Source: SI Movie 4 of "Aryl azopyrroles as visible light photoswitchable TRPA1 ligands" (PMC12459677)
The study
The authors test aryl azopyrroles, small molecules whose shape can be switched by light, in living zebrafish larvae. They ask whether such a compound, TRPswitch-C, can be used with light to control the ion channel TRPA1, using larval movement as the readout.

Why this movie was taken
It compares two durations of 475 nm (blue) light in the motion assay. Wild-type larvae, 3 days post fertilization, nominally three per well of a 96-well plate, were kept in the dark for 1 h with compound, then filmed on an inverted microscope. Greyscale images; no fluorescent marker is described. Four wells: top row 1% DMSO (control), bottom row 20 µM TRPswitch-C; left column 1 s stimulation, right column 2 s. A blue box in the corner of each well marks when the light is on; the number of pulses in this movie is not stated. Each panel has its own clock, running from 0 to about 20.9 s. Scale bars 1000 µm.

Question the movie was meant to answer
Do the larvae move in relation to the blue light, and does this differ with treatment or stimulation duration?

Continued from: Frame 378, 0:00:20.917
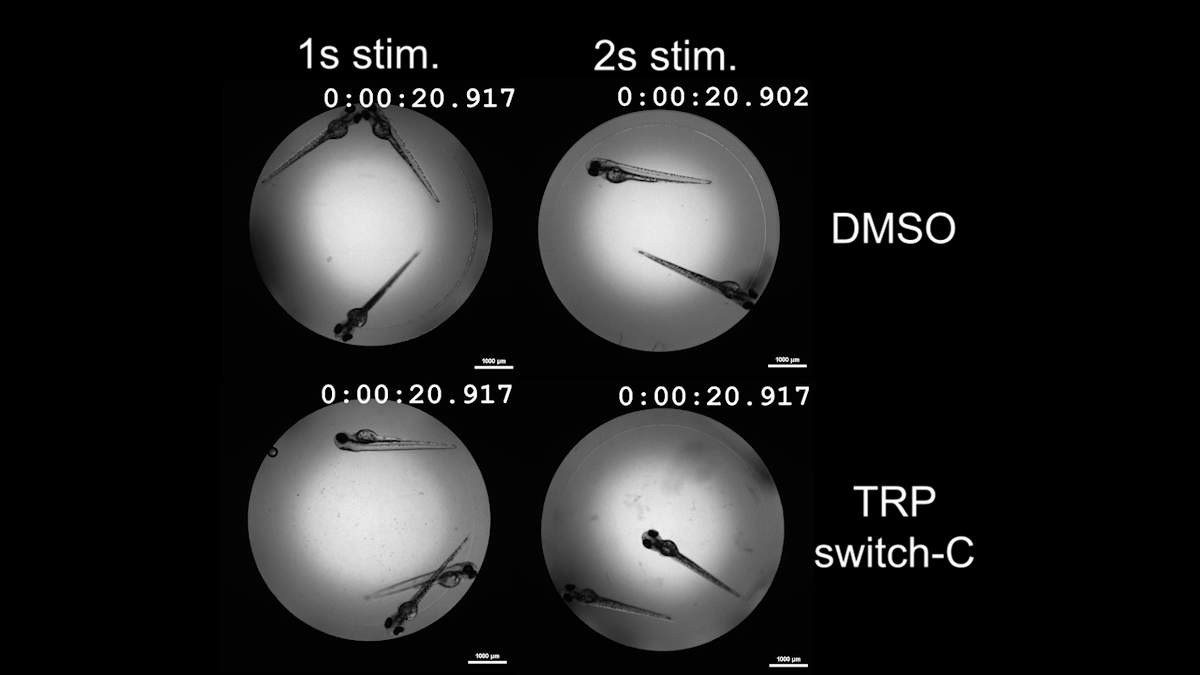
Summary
In zebrafish, opening Trpa1b depolarizes sensory neurons, which recruit hindbrain and spinal circuits to bend the trunk muscle alternately left and right. The movie shows only this final motor output. Each treated well holds three larvae, one of them at first only a soft shadow by the wall. All larvae rested until the light began at about 10.0 s, so dark-incubated TRPswitch-C did not drive swimming. With compound and a 1 s pulse, the first larva launched between 10.61 and 10.66 s, its wellmates followed after it reached them, and vigorous swimming continued after light-off at about 11 s. With 2 s, two treated larvae launched in the same frame, between 12.06 and 12.11 s, just after light-off, and the third soon after. Swimming came in bouts with pauses and ended by about 16 s in both treated wells. Light probably switched the compound until sensory neurons reached threshold; its relaxation, channel desensitization, fading arousal or fatigue could explain the stop. Among controls, one 1 s larva flicked its tail at 10.2 s, just after light onset; one 2 s larva beat its tail from about 12.6 to 13.9 s and flicked once at 17.65 s, and another swam from about 19.8 s.

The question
The movie answers this partly. Treated larvae in both wells swam after the light began, whereas four of six controls stayed at rest through the treated response, one only twitched and one beat its tail for just over a second. The 9.908, 12.010 and 15.313 s frames show rest, swimming in the 1 s treated well, and activity in both. The treatment difference is therefore strong here. Duration has no clear benefit: 2 s larvae started later and stopped at a similar time. That comparison is weak, because the 1 s recordings also appear in another movie of this paper labelled 390 nm, and their background brightens about three times more with the light than in the 2 s wells, so wavelength as well as duration may differ. One pulse, one well per condition and interacting larvae also limit it. Nothing in this movie identifies Trpa1b, but in a companion movie that includes the same 1 s wells, Trpa1b mutants with TRPswitch-C stay still through three pulses, which supports it.

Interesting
1. Swimming outlasted light by 4-5 s, in bouts. I am confident of this, but not of the cause: slowly relaxing compound or aroused hindbrain circuits could sustain it. With another light-activated ligand, optovin, zebrafish Trpa1b currents in cultured cells took about 11 s to decay (time constant) and did not rapidly inactivate in the light [PMC5605526], so lingering channel activity is plausible. In the companion movie the 1 s treated larvae swim again after a second and third pulse, so the stop was not lasting desensitization or exhaustion. Sensory-neuron calcium imaging, plus a second wavelength that reverses the switch, could separate the rest.

2. Two larvae in the 2 s treated well launched together within 0.2 s of light-off, although the first 1 s larva launched during light. Their shared timing points to a common cue, light-off or build-up to threshold, rather than one triggering the other; confidence is moderate. In a companion movie of 1 s pulses at other wavelengths, launches occur both before and after light-off, so light-off is not required. Singly housed larvae, varied pulse lengths and measured light dose would test it.

3. Treated larvae often started as a swimmer reached them (11.4, 13.8 and 15.3 s), while a control stayed still as a neighbour swam past. Active Trpa1b might sensitize touch responses. This is tentative, because one treated larva also ignored a passing swimmer for some time. Calibrated touches to single larvae, with and without Trpa1b, would test it.

